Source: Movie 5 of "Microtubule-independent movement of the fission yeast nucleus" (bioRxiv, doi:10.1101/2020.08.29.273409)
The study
The authors film living Schizosaccharomyces pombe cells during interphase growth, using drugs and mutants to ask what affects the position and movement of the nucleus.

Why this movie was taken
It tests cells lacking Myo52, a class V myosin (actin-based motor). All cells are myo52Δ and express CRIB-3mCitrine, which binds active Cdc42 and marks growing cell tips in interphase and the septum during division; it also labels the nucleus (an artefact, used here to follow it). Contrast appears inverted: darker means more signal. Six panels, two rows by three columns: left column, +DMSO (solvent control); middle and right columns, +MBC (drug that depolymerises microtubules, added 15 min before imaging). Cells chosen for analysis grow at one tip. Each frame is a maximum projection of Z-sections 0.6 µm apart, at 25°C. Frames are 5 min apart; the longest sequence lasts 330 min and sequences vary in length, so some panels may end early. No clock or scale bar is visible.

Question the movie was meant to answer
How, if at all, does the nucleus change position over time in myo52Δ cells, with and without MBC?

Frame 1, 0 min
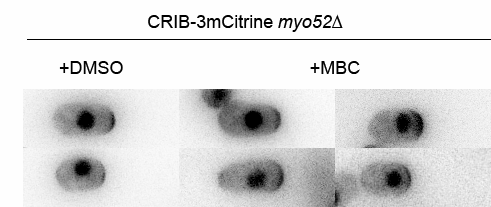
In these fission yeast cells, active Cdc42 has already picked one end for growth: CRIB forms a cap at one tip, clear in most cells and faint in the lower DMSO cell, while the opposite end has little. In wild-type cells, Cdc42 promotes actin cable assembly through the formin For3, and Myo52 carries secretory vesicles and wall-building enzymes along the cables to the tip [PMC3386988]. Microtubule bundles attached to the nuclear envelope push against both cell ends and keep the nucleus near the middle [PMC7814194]. Growth at a single tip challenges this, because the cell's centre shifts toward the growing end by half of each advance of the tip. A nucleus must move forward by that half to keep its place.

Here Myo52 is absent, which probably explains the short, stubby cells, and MBC should have removed the microtubules in four of the six. Actin cables and the other class V myosin, Myo51, should still be present. The test is therefore whether the nucleus can follow growth with neither microtubules nor this one motor.

Each cell has one compact nucleus and no septum, as expected in interphase. Along the long axis, both DMSO nuclei lie near mid-cell, though the lower one sits against a side. The MBC nuclei range from nearly central to displaced toward the CRIB-marked tip, most clearly in the two right-hand cells. One frame cannot tell whether that offset arose during the 15 min of drug or was there before, so each nucleus must be judged against its own start.

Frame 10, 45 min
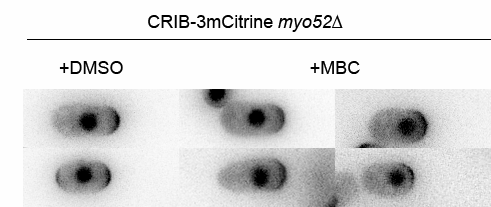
Active Cdc42 keeps driving slow growth at one end without Myo52, so the motor is not essential for elongation; diffusing vesicles or transport by the other class V myosin, Myo51, may suffice. The upper DMSO cell lengthens by a little under a tenth and the lower by about a tenth, both at the CRIB-rich tip, whose cap strengthens in the lower cell. That cell also shows CRIB at its opposite end at 15 and 45 min, fitting the known competition between tips for active Cdc42, but with no obvious growth there.

The DMSO nuclei wobble along the axis but stay near mid-cell, and the lower one leaves the side, as expected if microtubules push and recentre them. The MBC nuclei wobble too: the upper-right one drops back from the tip by 15 min, then returns. The right-hand pair and the lower-middle nucleus remain tip-shifted, ending about as far from the advancing tip as they began, so none has recentred. Net advances barely exceed the wobble, so directed movement is unproven.

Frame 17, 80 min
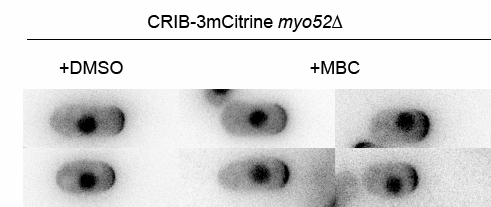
Active Cdc42 settles for now on one tip in the lower DMSO cell, where CRIB at the opposite end has faded by 55 min while the growing cap persists. That fits the capped tip winning the competition for active Cdc42. The DMSO cells lengthen by nearly a tenth. Their nuclei wobble but stay near mid-cell, consistent with microtubules still centring them, although the lower one drifts toward a side from 70 min.

The MBC cells elongate less, by only a few percent. The middle-column nuclei stay steady: the lower one advances by at least the half of its tip's growth that it needs to keep its relative position, and the upper one stays put in a cell that barely grows. Both hold their offset toward the tip, with smaller wobble than the DMSO nuclei.

The right-hand nuclei instead move away from their tips, despite strong caps. The upper-right one steps back toward mid-cell by 75 min. The lower-right one approaches its tip until 60 min, then by 70 min lies nearer mid-cell and off the axis, and it stays back through 80 min, so it has partly recentred. With microtubules presumably gone, these backward moves could be passive drift or a force from another system such as actin cables.

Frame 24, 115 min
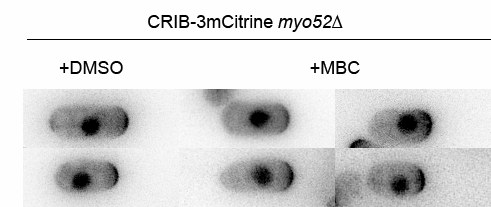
Active Cdc42 has not left the second tip of the lower DMSO cell for good: CRIB returns there at 90 to 95 min and again at 110 min, so the earlier win of the growing tip was only temporary. Cdc42 is known to oscillate between fission yeast tips with a period of about 4 to 6 min [PMC7464287], too fast for frames 5 min apart to follow, and this may be that. Growth remains evident only at the persistent cap. The nucleus in this cell moves the other way, leaving mid-cell after 100 min and lying clearly toward the non-growing end by 115 min. Microtubules, if they still push here, allow substantial excursions; the upper DMSO nucleus wobbles but stays near mid-cell.

The MBC nuclei differ. The lower-right one falls back until 90 min, then advances by 100 min and roughly follows its growing tip, though slight drift of the whole cell adds to this. The upper-right nucleus keeps its distance from the tip. The lower-middle one advances, then slips back, but since the start it has still covered about half its tip's growth, roughly the share needed to keep its place. The upper-middle nucleus creeps forward with little wobble, in a cell with a weak cap and little growth, so following in that cell is not yet clear.

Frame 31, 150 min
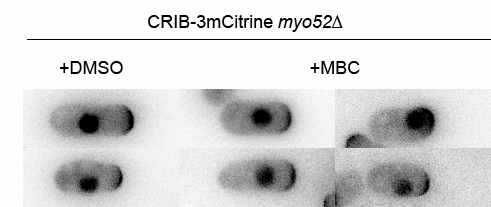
Microtubules, presumably intact in DMSO, probably help recentre the lower DMSO nucleus: it returns from the non-growing end to mid-cell by 120 min and stays there, though against one side. This fast return, far quicker than growth, fits pushing from both ends. The upper DMSO nucleus wobbles near the middle while its cell lengthens by about 6%. In the lower cell, active Cdc42 switches tips outright: CRIB is stronger at the second tip at 135 and about matches the growing cap again at 145 min, with that cap weakened each time and restored by the next frame. This seesaw strengthens the case for competition or oscillation between tips.

In MBC, both middle-column nuclei creep forward about as far as their tips. The accumulated advance is now well above their wobble. Since the start the upper nucleus has moved forward by about 8% of the initial cell length for 12% of growth, and the lower by about 14% for 19%, so both follow growth without microtubules or Myo52. Another system must move them, probably the remaining actin cables.

The lower-right nucleus lies off-axis and advances about as far as its tip. The upper-right nucleus leaps between 145 and 150 min by about 8% of cell length, until it merges with the CRIB cap in projection. Growth cannot explain that step; a sudden actin-based pull or passive drift could.

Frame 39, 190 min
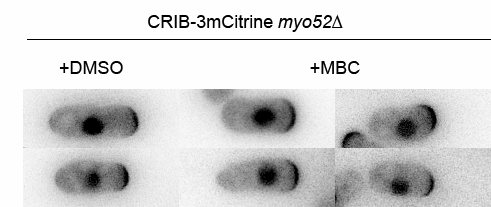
Both DMSO nuclei keep pace with a shifting cell centre, as expected if their microtubules are intact. Their cells lengthen by about 5% (upper, to 185 min) and 9% (lower), yet the nuclei end near mid-cell, and by 190 min the lower one has also left the side for the long axis, probably recentred by microtubules.

In MBC, the upper-right nucleus does not hold its leap: it separates from the CRIB cap by 155 min, then slips back gradually until it lies near mid-cell, off the axis, while the cap remains strong. A lasting pull toward the Cdc42 zone is therefore unlikely here, though a transient actin-based pull or passive drift remains possible. CRIB does not show the actin cables, which could change while the cap persists. The lower-right nucleus also retreats after 165 min as its tip advances, ending near mid-cell but against a side. Without microtubule centring, such returns may be simple wandering.

The middle-column nuclei behave differently under the same drug: each goes on advancing smoothly, by about half of its tip's growth, so each holds its relative position in the cell. Following therefore persists in these two cells while the right-hand pair loses it.

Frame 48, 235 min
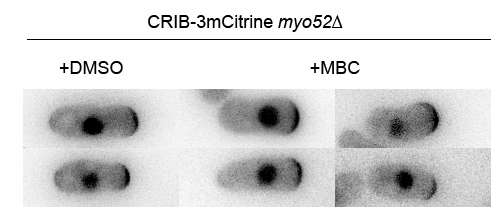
Without microtubules or Myo52, the MBC nuclei take different paths although their cells keep growing. The upper-right nucleus shifts sideways onto the long axis at 200 min, is back off it by 205 min, and then retreats to just behind mid-cell while the CRIB cap stays strong. This further weakens the case for a lasting pull toward active Cdc42.

The upper-middle nucleus, by contrast, steps forward after 210 min and matches its tip's advance over the interval. It has now moved forward by about a fifth of the initial cell length for about a quarter of growth, clear following without microtubules or Myo52. The lower-middle nucleus lags its tip slightly until 215 min, but over its whole record it has covered nearly two thirds of its tip's growth, keeping its relative place in the cell. The lower-right nucleus advances slightly while leaving the side for the axis, despite a weak cap. A nucleus can thus leave a side without microtubules, which makes crediting them for the same move in the lower DMSO cell less secure; crowding or chance drift might also do it.

The lower DMSO nucleus shifts slightly, staying near mid-cell. The upper DMSO panel is static throughout, the lower one from 205 min and the lower-middle MBC panel from 220 min, because their recordings have ended, so they say nothing further about nuclear movement.

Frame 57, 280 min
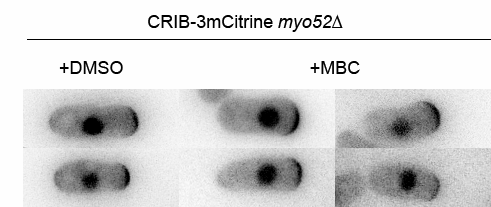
The upper-right MBC nucleus can still shift toward the growing end without Myo52 and, presumably, without microtubules, but irregularly. It first lags, moves forward between 250 and 260 min, slips back at 270 and advances again by 275 to 280 min. It gains more than its tip and returns from behind mid-cell to about the middle, though still off the axis. The strong CRIB cap persisted through both its earlier retreat and this return, so active Cdc42 at the tip does not by itself set the direction. The stop-and-go movement contrasts with the smooth advance seen earlier in the middle-column cells.

The lower-right nucleus steps forward by 240 min and its tip catches up by 250 min, leaving their spacing nearly unchanged even as the CRIB cap weakens. This fits movement with growth, but wandering could do the same.

The upper-middle panel is static after 240 min and the lower-right after 255 min, because their recordings have ended, as in DMSO and the lower-middle panel. Their stillness is not evidence of anchoring.

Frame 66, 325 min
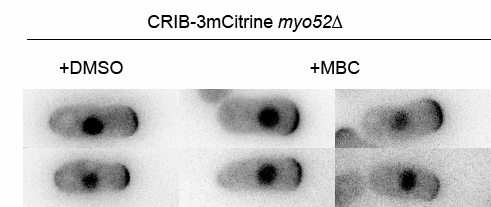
The nucleus of the upper-right MBC cell regains the long axis without following its growing tip. At 285 min it jumps forward by about 8% of cell length and is back within 5 min, another sudden move far faster than growth; the CRIB cap is dimmer in that one frame, so a stronger Cdc42 signal does not accompany the jump. The nucleus then leaves the side by 290 min, slips partly back at 310 min and is on the axis again by 315 min. Meanwhile the CRIB-rich tip advances by about 4% of cell length, but the nucleus makes no net advance, ending near or slightly behind mid-cell. Its lag beneath a cap that is otherwise strong again argues against a lasting pull toward active Cdc42.

With microtubules presumably gone, the sideways recentring may reflect cytoplasmic crowding or random motion, and it repeats what the lower-right nucleus did. Microtubules are therefore not clearly required for leaving a side.

An adjacent cell in the same panel, which lost its earlier cap by 220 min, builds up CRIB at its end again from 310 min, so Cdc42 can still polarise this late in MBC.

The other five panels are held frames from recordings that ended earlier; they cannot be read as nuclear anchoring.

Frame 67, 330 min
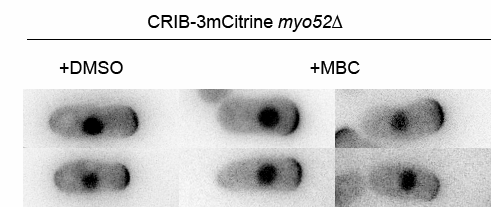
The nucleus of the upper-right MBC cell, the only one still being recorded, ends near or slightly behind mid-cell and close to the long axis. In the last 5 min it shifts back by no more than its usual wobble, while the CRIB cap stays strong and the tip barely advances. The neighbouring cell keeps its CRIB-marked end, so Cdc42 polarity persists late in MBC. The other panels remain held at their last frames.

Over the whole movie, both DMSO nuclei stayed around mid-cell as their cells grew, apart from one excursion that was corrected, which fits microtubule centring. The MBC nuclei fall into two kinds. Both middle-column nuclei advanced smoothly with growth, by enough to keep or slightly increase their forward position. Both right-hand nuclei moved irregularly, with jumps and retreats, and ended far less advanced relative to cell length than they began. Without Myo52 and, presumably, microtubules, nuclei can therefore still follow a growing tip, but in some cells the movement becomes erratic. Whether losing Myo52 causes the erratic kind needs MBC-treated myo52+ cells, which are not shown here.

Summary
In myo52Δ cells, active Cdc42, reported by CRIB, marks a growing tip, so elongation can proceed without this motor. One-ended growth shifts the cell centre toward that tip by half of the tip's advance. In wild-type cells, microtubules pushing on both ends move the nucleus to match [PMC7814194]. Both DMSO nuclei stayed around mid-cell as their cells lengthened by about 40–50%, though they wobbled by some 4% of cell length per frame. The lower one strayed toward the non-growing end at 115 min and was back by 120 min, probably through microtubule pushing. The recordings end at 185 min (upper) and 200 min (lower).

The MBC cells grew at roughly half to two thirds of the DMSO rate, and their nuclei behaved in two ways. The middle-column nuclei crept steadily forward with less wobble than the DMSO nuclei. Measured from the non-growing end, the upper one covered about three quarters of its tip's advance by 240 min and the lower nearly two thirds by 215 min, when their recordings end. Both thus kept or slightly increased their forward position, and they moved about as fast as the DMSO nuclei. The right-hand nuclei were erratic. The lower-right one retreated by 90 min, advanced, retreated to mid-cell by 190 min, then advanced until its record ends at 255 min. The upper-right one leapt to the CRIB cap at 150 min, withdrew to behind mid-cell by 235 min, jumped forward briefly at 285 min, and ended near mid-cell at 330 min.

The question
With DMSO, myo52Δ nuclei moved with the cell centre (0, 80 and 185–190 min), so Myo52 is not needed for approximate centring. With MBC, both middle-column nuclei followed growth (0, 150, 215–240 min), so neither Myo52 nor, presumably, microtubules are needed for movement toward the growing tip. The right-hand nuclei show that this following can fail: they moved suddenly, sometimes away from the tip, and fell from well forward (0 min) to near mid-cell (190, 330 min).

Other recordings of the study help. In MBC-treated cells with normal Myo52, nuclei advance smoothly and stay near mid-cell, and in MBC-treated cells lacking both class V myosins (myoVΔ) they also advance smoothly. In MBC-treated cells lacking the formin For3, nuclei stay almost still while the tip grows. The mover without microtubules therefore probably depends on For3's actin cables but not on myosin V cargo transport, and the erratic nuclei may reflect unstable cables in some myo52Δ cells, which this movie does not show. Six cells, unequal recordings and no visible check of microtubule loss mean it cannot say how common each behaviour is.

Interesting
1. Both right-hand MBC cells come to grow off-axis: their CRIB-marked ends tilt away from the original long axis by 190 min and remain tilted. Microtubules are known to deliver Tea1, which helps place growth, though few tea1Δ cells mistake its direction [PMC11602027], so their loss may let the Cdc42 zone wander. An MBC-treated myoVΔ cell tilts similarly, while the MBC-treated wild-type cells filmed stay nearly straight, so missing class V myosin may contribute. I am fairly sure of the tilt, but not its cause. Comparing tip angles in myo52Δ and myo52+ cells, with and without MBC, and in tea1Δ cells would test this.

2. The upper-right nucleus leaps to the CRIB cap between 145 and 150 min and jumps forward again at 285 min, each far faster than growth and each largely undone within 5 min. A transient actin-based pull or drift could do this. Confidence in the cause is low, from one cell in projection. Faster 3D imaging with nuclear-envelope and actin-cable markers, with and without latrunculin A, would help.

3. In the lower DMSO cell, CRIB repeatedly returns to the second tip (15, 45, 90–95, 110, 135, 145 min), rivalling or exceeding the growing cap at 135 and 145 min, without obvious growth there. Cdc42 may be oscillating below a growth threshold. The known period, about 4 to 6 min [PMC7464287], is close to the frame interval, so the movie cannot give the true rhythm. I am fairly sure of the recurrence. Imaging CRIB and wall growth at both tips every few seconds to a minute would test it.

